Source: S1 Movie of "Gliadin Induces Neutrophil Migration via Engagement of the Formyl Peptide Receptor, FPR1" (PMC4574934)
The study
The authors expose mouse intestine, and isolated mouse and human neutrophils, to gliadin (a component of wheat gluten, pre-digested with pepsin and trypsin, "PT-gliadin") and study early innate immune responses.

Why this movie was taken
It is the gliadin-treated part of an intravital imaging experiment; a separate movie shows a loop injected with PBS as control. An anaesthetised Lys-GFP mouse (C57BL/6 background) had a 5-cm loop of proximal small intestine externalised with its blood flow preserved, and about 200 µl PT-gliadin (1 mg/mL) was injected into the lumen. Green is GFP, which the paper says is expressed selectively in neutrophils and macrophages; it describes neutrophils as bright green. Single panel, apparently the wide-field view from the serosal (outer) side. Methods: one image every 15 s for 3 h; the interval and span of this file are not confirmed. No clock, scale bar or labels are visible in the first and last frames; the time of the first frame relative to injection is not given.

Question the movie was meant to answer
How do GFP-expressing cells in the duodenum behave over time after PT-gliadin is placed in the lumen?

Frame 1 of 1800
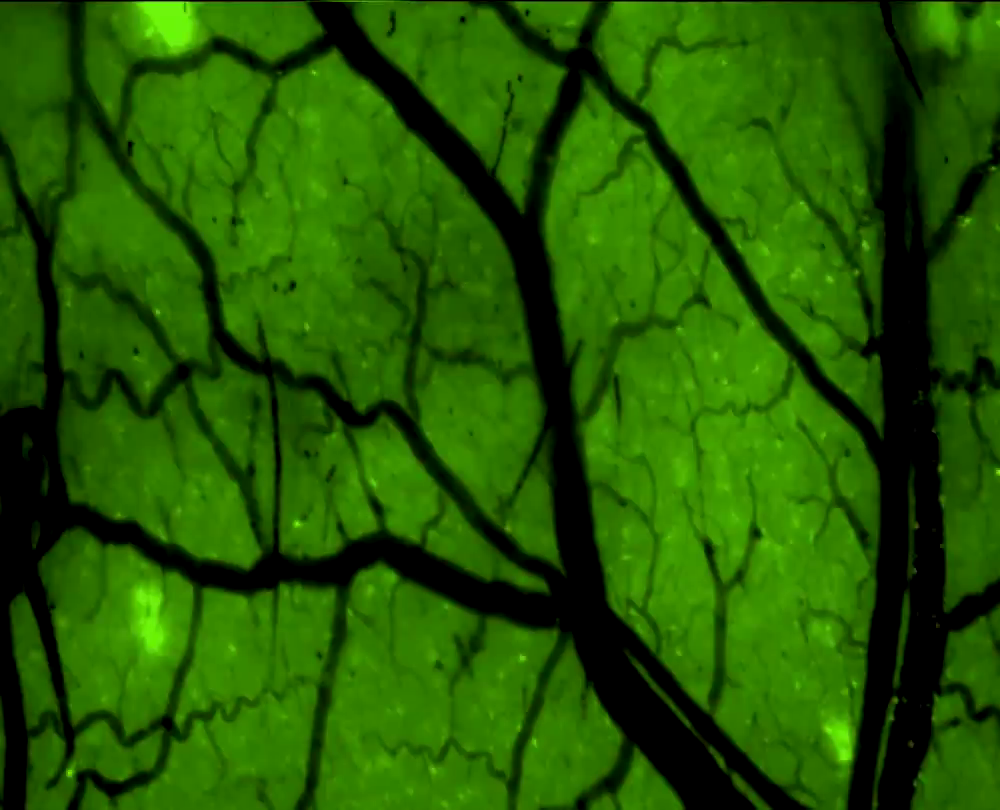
The wall of the proximal small intestine is seen alive, apparently from its serosal side, with its blood supply intact. Paired arteries and veins feed and drain a branching submucosal and muscular network. These vessels stand out as dark trees, probably because haemoglobin absorbs the light and the plasma carries no label. Lys-GFP marks neutrophils and macrophages. Resident macrophages normally patrol the gut wall, while neutrophils mostly circulate and leave small venules only when signals from the tissue make the endothelium adhesive and draw them out.

The experiment asks whether PT-gliadin in the lumen can raise such a signal across the epithelium, quickly enough to be an innate response.

At this point the wall looks largely quiet. Small bright points, probably single GFP-positive cells, lie scattered through the tissue and beside some vessels, without dense cuffs around the venules. The diffuse glow between vessels is probably autofluorescence mixed with GFP cells lying deeper. A few larger bright patches could be clustered GFP cells, lymphoid tissue or fluorescent luminal content; one frame cannot separate these. Nor can it show which cells are rolling, adherent or resident. Because the delay since injection is unknown, this is a starting reference rather than a proven untreated baseline.

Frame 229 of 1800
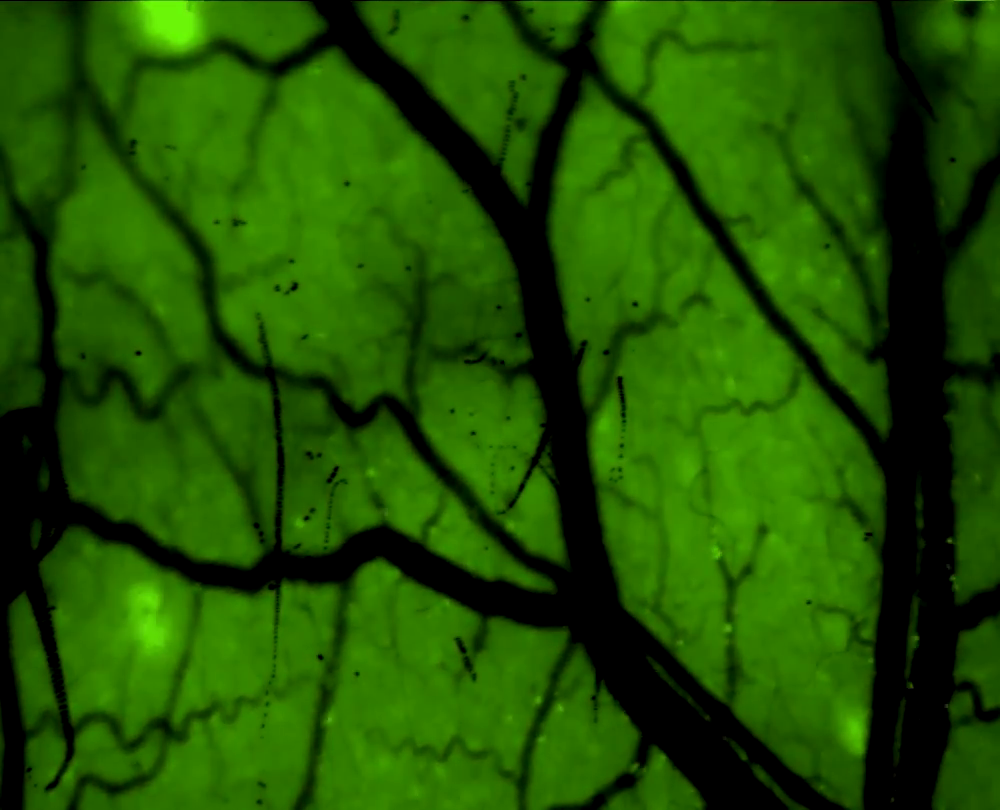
Neutrophils are beginning to stick to the vessel wall, at a few sites rather than throughout the gut. In the small Y-shaped vessel beside the large artery-vein pair, single bright Lys-GFP cells first appear at changing places along the stem, as if passing. From about frame 110 a few gather just above the fork, and that site stays occupied while the odd cell still appears on the stem. Such lingering fits arrest on activated venular endothelium, where in other tissues selectins slow the cells and integrins then hold them (PMC6699825). The frames do not resolve whether any have crossed the wall, and slowed flow could also trap them.

In the large vessel nearby, bright cells already line one side; they become more conspicuous midway and change position repeatedly. This suggests rolling or reversible attachment rather than steady accumulation. Their thinning at the end cannot be read as detachment.

The fading of scattered tissue cells is likewise not evidence that they left, because fine vessels blur too as focus drifts. The large bright patches stay put, so they are not newly recruited clusters. Without the control, gliadin cannot be separated from surgical handling as the trigger.

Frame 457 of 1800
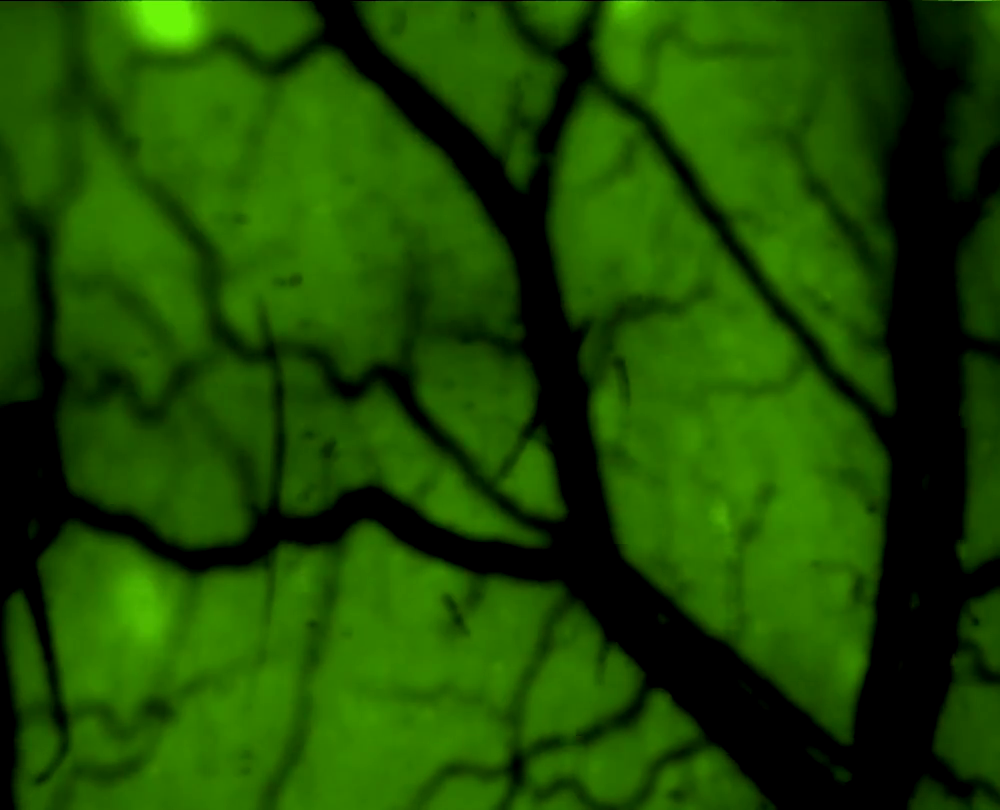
Neutrophils keep accumulating just above the fork of the small Y-shaped vessel, although the gut wall is deforming and going out of focus, so recruitment can be followed reliably only at this site. Separate Lys-GFP cells give way to one bright spot. Blur alone could fuse neighbours, but it would not raise their total light, and the summed signal there rises from about frame 350 while the opposite limb of the same fork shows no gain. More cells are therefore probably being held, which supports lasting arrest. Whether they are also clustering, as neutrophils do in other inflamed tissues, is not resolved.

The row of cells lining the large vessel nearby is still distinct early on, then fades. Cells along the Y's stem fade too, as fine vessels lose their edges, so neither loss shows detachment or emigration.

The central and lower wall shifts toward the upper part, which stays nearly fixed, and new branches come into view from below. The distance between the upper vessel fork and the main trunk junction falls by about a tenth. This uneven movement probably reflects smooth-muscle tone or settling of the fluid-filled loop. The large vessels look broader and the gaps between paired vessels close, but tilting and defocus explain this as well as vasodilation.

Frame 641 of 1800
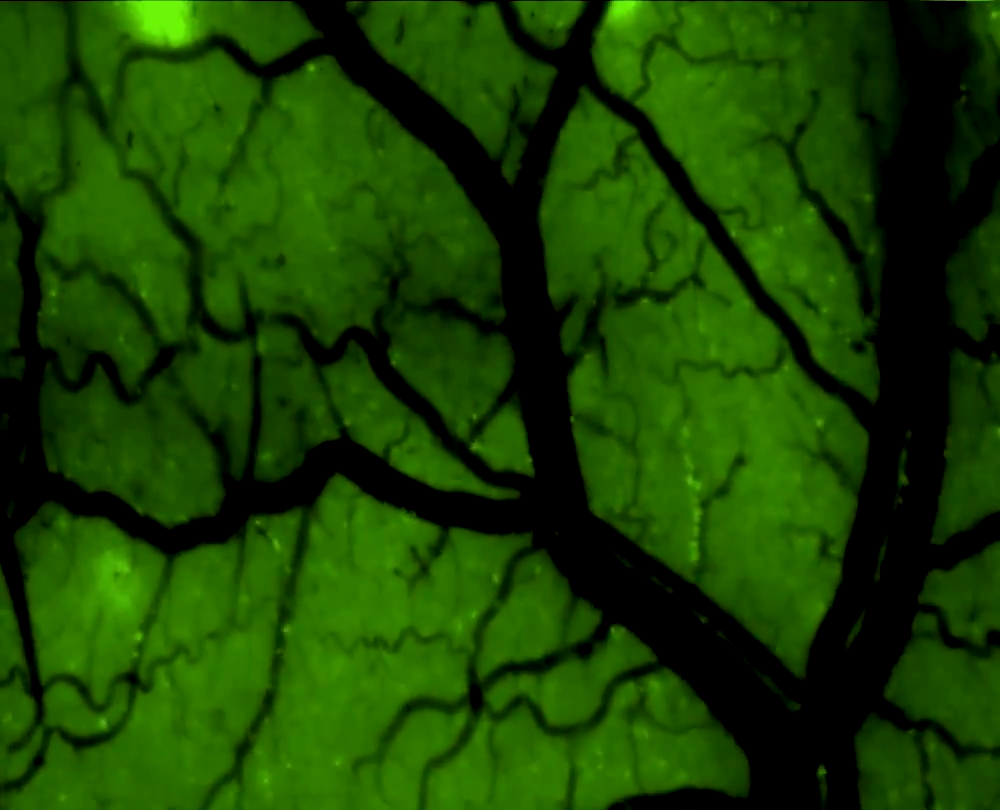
Neutrophils now line a longer stretch of the small Y-shaped vessel, consistent with activated endothelium along much of its length rather than one sticky point. Focus stays poor until about frame 568 and then returns within a few frames. Lys-GFP cells are already crowded above the fork at that moment, so most of this recruitment happened during the blurred stretch and its exact onset is hidden. Over the following tens of frames, beads appear along the stem and the segment above the fork. This change happens in focus, so cells are probably crawling or being joined by newcomers, as adherent neutrophils do in other inflamed venules. The frames still do not show them crossing the wall.

Smaller groups also persist elsewhere, beside a fine vessel below the horizontal trunk and near a side branch above it. The many scattered cells reappear together with the finest vessels, so this is refocusing, not a sudden influx, and their earlier fading was not departure.

The gaps between paired large vessels reopen, so their closure was mostly blur. The main trunk, however, remains clearly broader than at the start even in focus, while the thinner diagonal vessel keeps its width. Distension or dilation of the trunk therefore stays possible, although the wall around it is also shortening.

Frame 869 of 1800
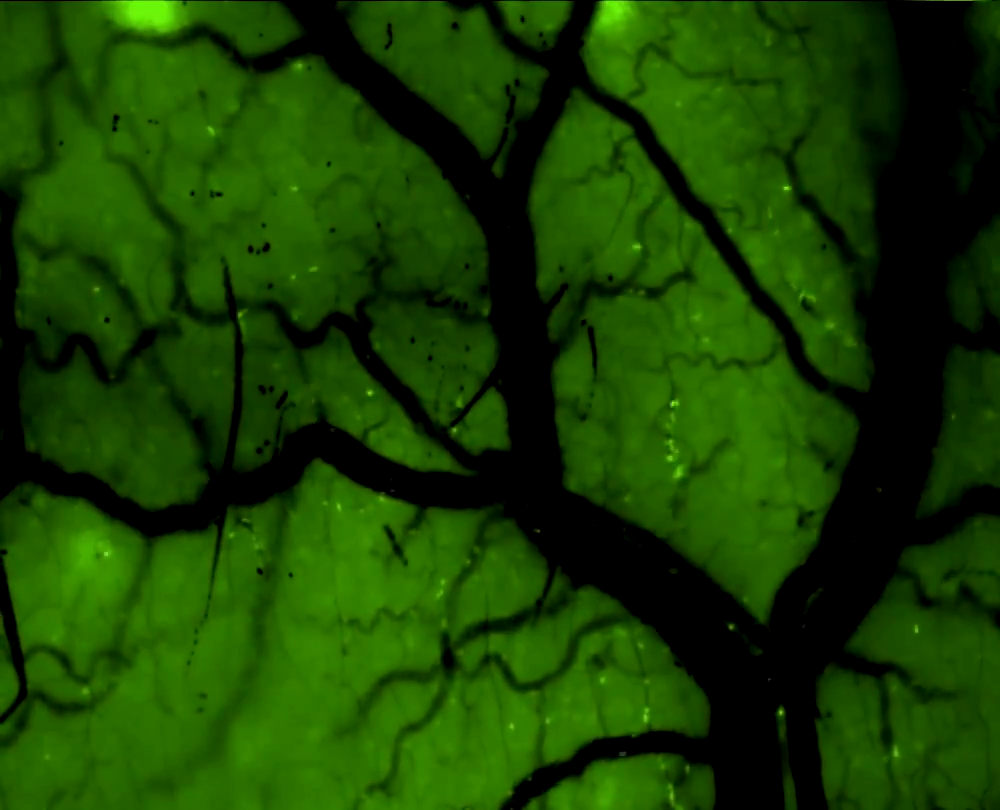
Neutrophil adhesion is becoming a turnover process, with recruitment showing up at more than one venule. At the Y-shaped vessel, Lys-GFP cells repeatedly redistribute: they brighten above the fork, extend down the stem, concentrate at the fork, then end as separate beads from the upper segment to the fork, with few left on the stem. Activated endothelium thus probably keeps catching cells while others crawl, detach or emigrate, although the stem also softens and the frames do not follow individuals.

Short strings of cells also gather on fine parallel vessels below and beside the large vessel junction, and along vessels under the horizontal trunk. Some are bright now, while a row in the upper part of the wall was clear midway and has thinned. Some of this reflects tissue moving into view.

Dark streaks and dots sharpen across other parts of the wall while deeper fine vessels soften. They come into focus separately from the vessels and cross over them, so they are probably material lying on the serosa rather than stalled blood. They also show that the plane of focus is drifting toward the outer surface, which accounts for part of the fading deeper in the wall.

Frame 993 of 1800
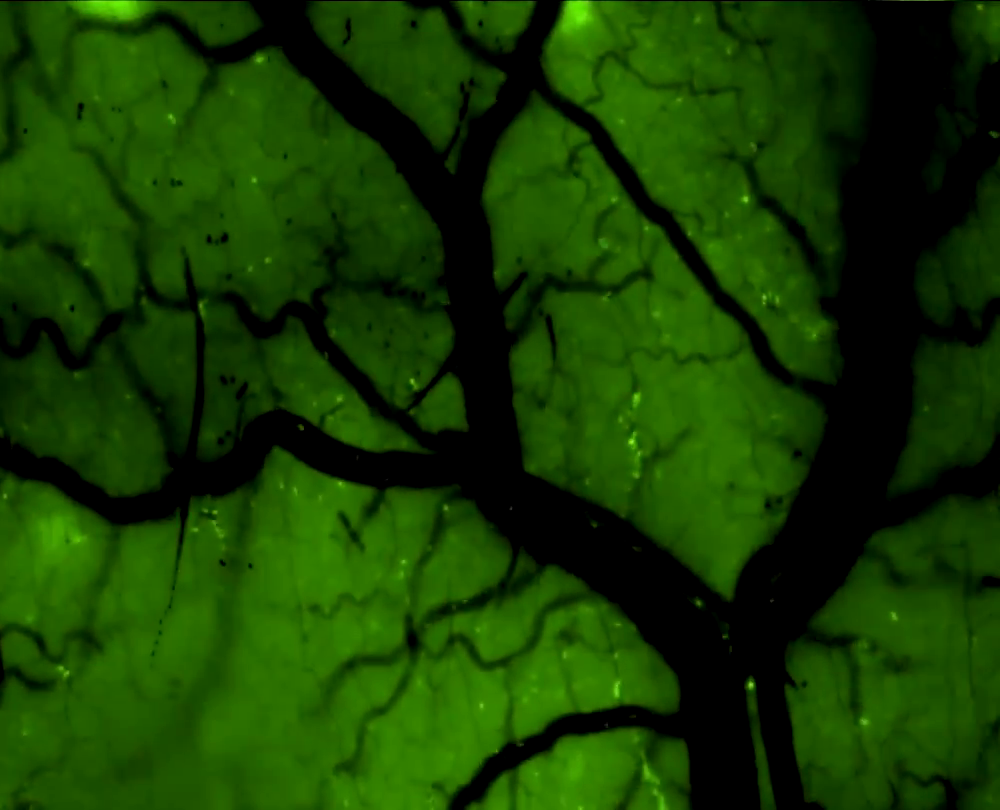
Neutrophil recruitment is now sustained at the Y-shaped vessel, with only small changes at neighbouring vessels. Lys-GFP cells keep a continuous, rearranging string from the segment above the fork to the fork itself, with a few just below it, so the endothelium there probably still holds cells even as individuals change place.

The clearest local addition is a group near the large vein, at the end of the row beside the diagonal vessel, which becomes fuller in the second half. A short row on a small vessel farther up also appears late, then is gone again, as brief attachment would look. The loose group beside the diagonal vessel rings a dark spot, probably a small vessel, without a clear gain. On a thin curved branch above the short side vessel, one bright cell gives way to two or three dimmer spots, too few to call spread. Beside the main trunk, a fine vessel already carries bright cells on both sides of a dark branch, and more of it is drifting into view.

Together these sites suggest a signal reaching several venules, but patchily. The frames still do not show whether cells have crossed the wall.

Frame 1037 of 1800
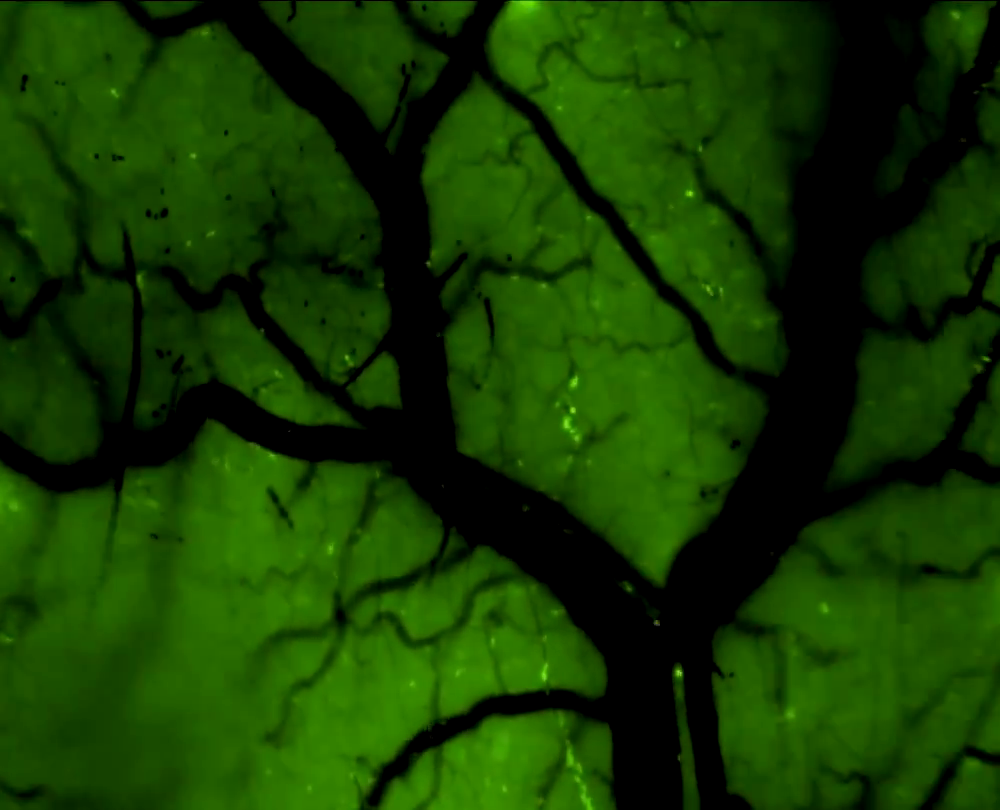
Neutrophils are consolidating at the Y-shaped vessel, with little further spread. The Lys-GFP string above the fork first stays beaded, then its cells draw into brighter, closely packed groups. From about frame 1012 one spot a little above the fork brightens and stays occupied, while the cell at the string's upper end persists; signal below the fork weakens. This local change fits crawling or fresh capture on activated endothelium. In other injured tissues, neutrophils also attract one another with leukotriene B4 (PMC7372224), but that is only a possibility here, and the frames do not show them crossing the wall.

Cells on the fine parallel vessels below the large trunk hold their places, supporting lasting arrest. Near the large vessel junction, one bright spot stays fixed while others appear in single frames, as expected if a few cells pass or attach briefly.

The few cells on the thin curved branch do not increase and fade as the fine vessels soften. The wall drifts, pauses, then moves again, probably from gut motion or settling, bringing cells beside a peripheral branch into view rather than newly recruiting them.

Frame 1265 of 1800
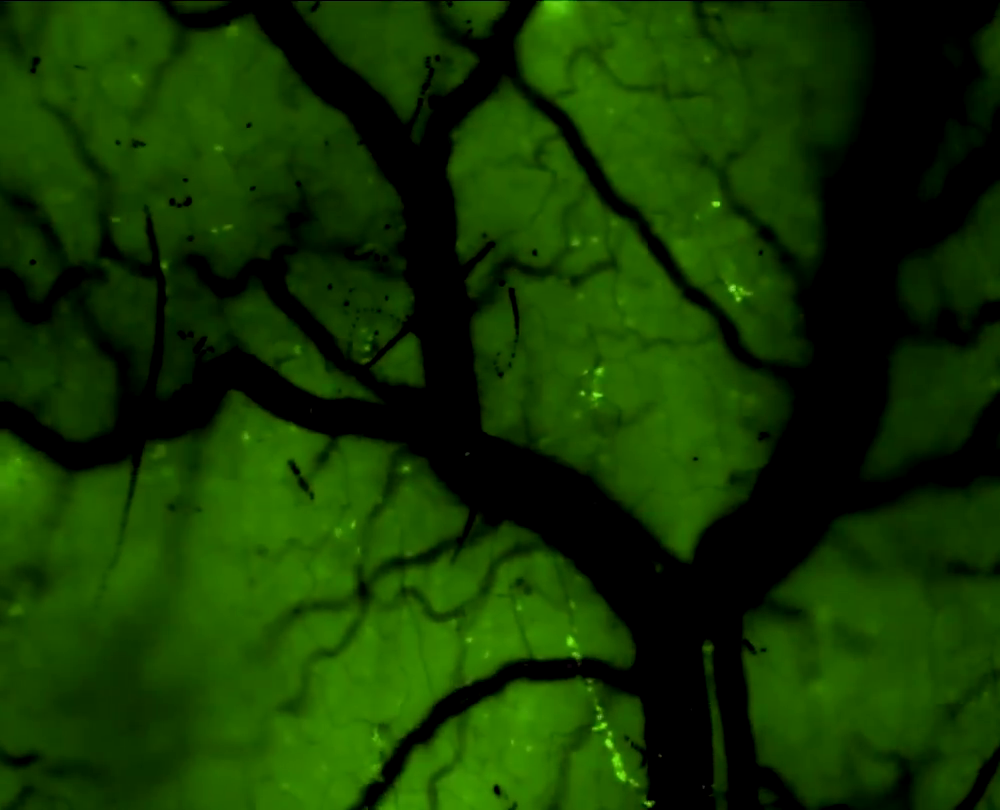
Neutrophils are massing at a second site while those at the Y-shaped vessel stop moving about. Beside the diagonal vessel, a loose, faint Lys-GFP group changes little at first. Its signal then rises about three- to fourfold between roughly frames 1080 and 1220, and it becomes a compact, bright cluster that lasts. Nearby fine vessels do not sharpen to match, so focus alone is an unlikely cause. Local capture or crawling of cells toward one another would fit; in other inflamed tissues such clustering can be self-amplifying (PMC7372224).

At the Y-shaped vessel, the stem and then the fork lose most of their cells, but the group above the fork keeps its total signal. There the string resolves into a few bright beads, in an upper and a lower pair, that hold nearly the same places through the second half. Exchange thus gives way to firm arrest, or to cells parked just outside the wall. The cells lost lower down could have crawled up, detached or left the vessel; the fork has blurred and its wall cannot be placed.

The fine vessel beside the main trunk holds a long beaded string that becomes brighter, especially at its lower end. Upward tissue drift exposes some of that length, so its persistence and local crowding are the firmer evidence for continued adhesion.

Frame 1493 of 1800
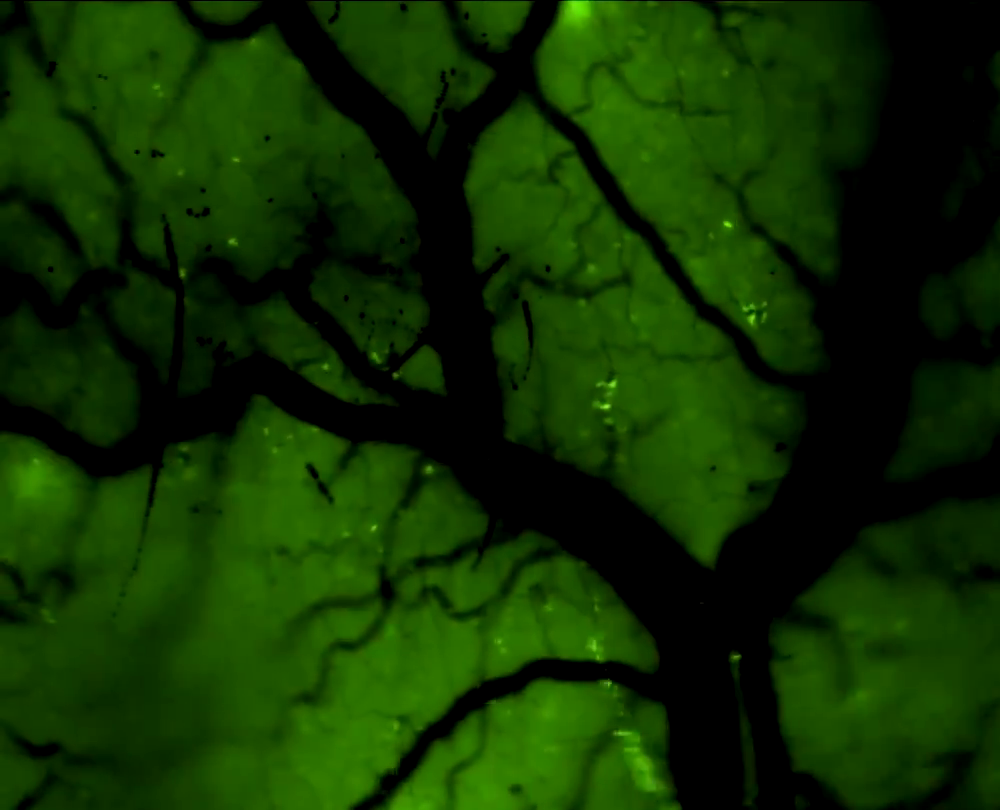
Neutrophils are now accumulating most strongly on the fine vessel beside the main trunk. Its Lys-GFP cells begin as mostly separate beads, then crowd into a thicker, almost continuous band at the lower end, and the signal of this stretch grows by roughly half. Although the wall keeps shifting, this stretch was already in view, so local capture or crowding is likelier than mere exposure. Beads are also seen against the dark side branch where the string crosses it, so the string probably runs nearer the serosa there.

Beside the diagonal vessel, the compact cluster opens into separate cells around a dark gap, while a single bright cell nearby stays put. The cluster's total signal dips and recovers to a similar level, so most of its cells have probably spread out around a small vessel rather than dispersed. Any swarm there has stopped growing.

At the Y-shaped vessel, cells just above the fork keep nearly the same two anchor positions, with small shifts between them and a few faint cells along the stem. This fits stable arrest more than rapid turnover. The sideways smearing of cells in the last frame is probably gut motion during imaging, not spreading, and crossing of the vessel wall remains unproven.

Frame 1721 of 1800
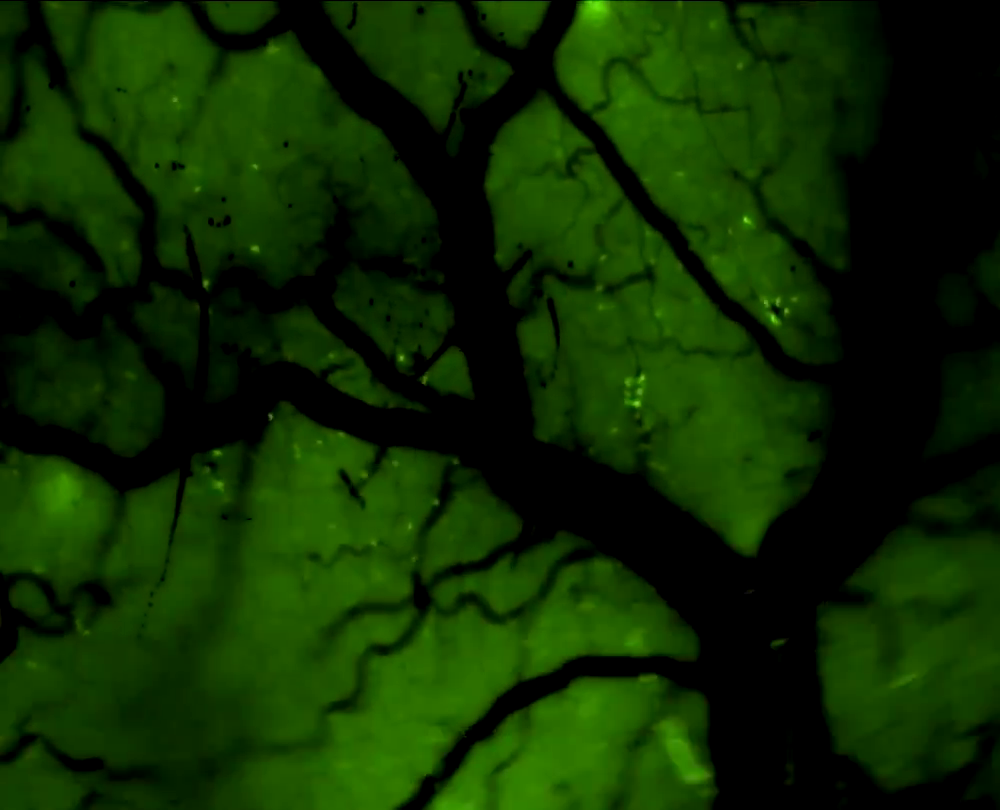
Neutrophil recruitment is still growing at one site while the others hold, and no new venule clearly joins in. On the fine vessel beside the main trunk, the crowded string brightens by a further fifth to a quarter up to about frame 1650 and then levels off, supporting continued capture followed by lasting adhesion. Its loss of beads in the last frame is not detachment, because gut motion smears that whole region.

Above the fork of the Y-shaped vessel, Lys-GFP cells fill in between fixed upper and lower anchors, making two short parallel rows of beads from about frame 1650. Cells held along opposite sides of one venule would give this pattern, though neutrophils just outside its wall would look the same, so emigration remains unproven. Below, the stem shows again as a dark vessel with few cells, so its emptying was not just blur.

Beside the diagonal vessel, the group blurs briefly with tissue motion but does not shrink. Its cells spread into a wider ring around a dark spot, probably a small vessel, while its single bright neighbour stays. One bright point over the large vessel junction comes and goes at nearly the same place. It could be an arrested neutrophil or a cell lying over the vessel.

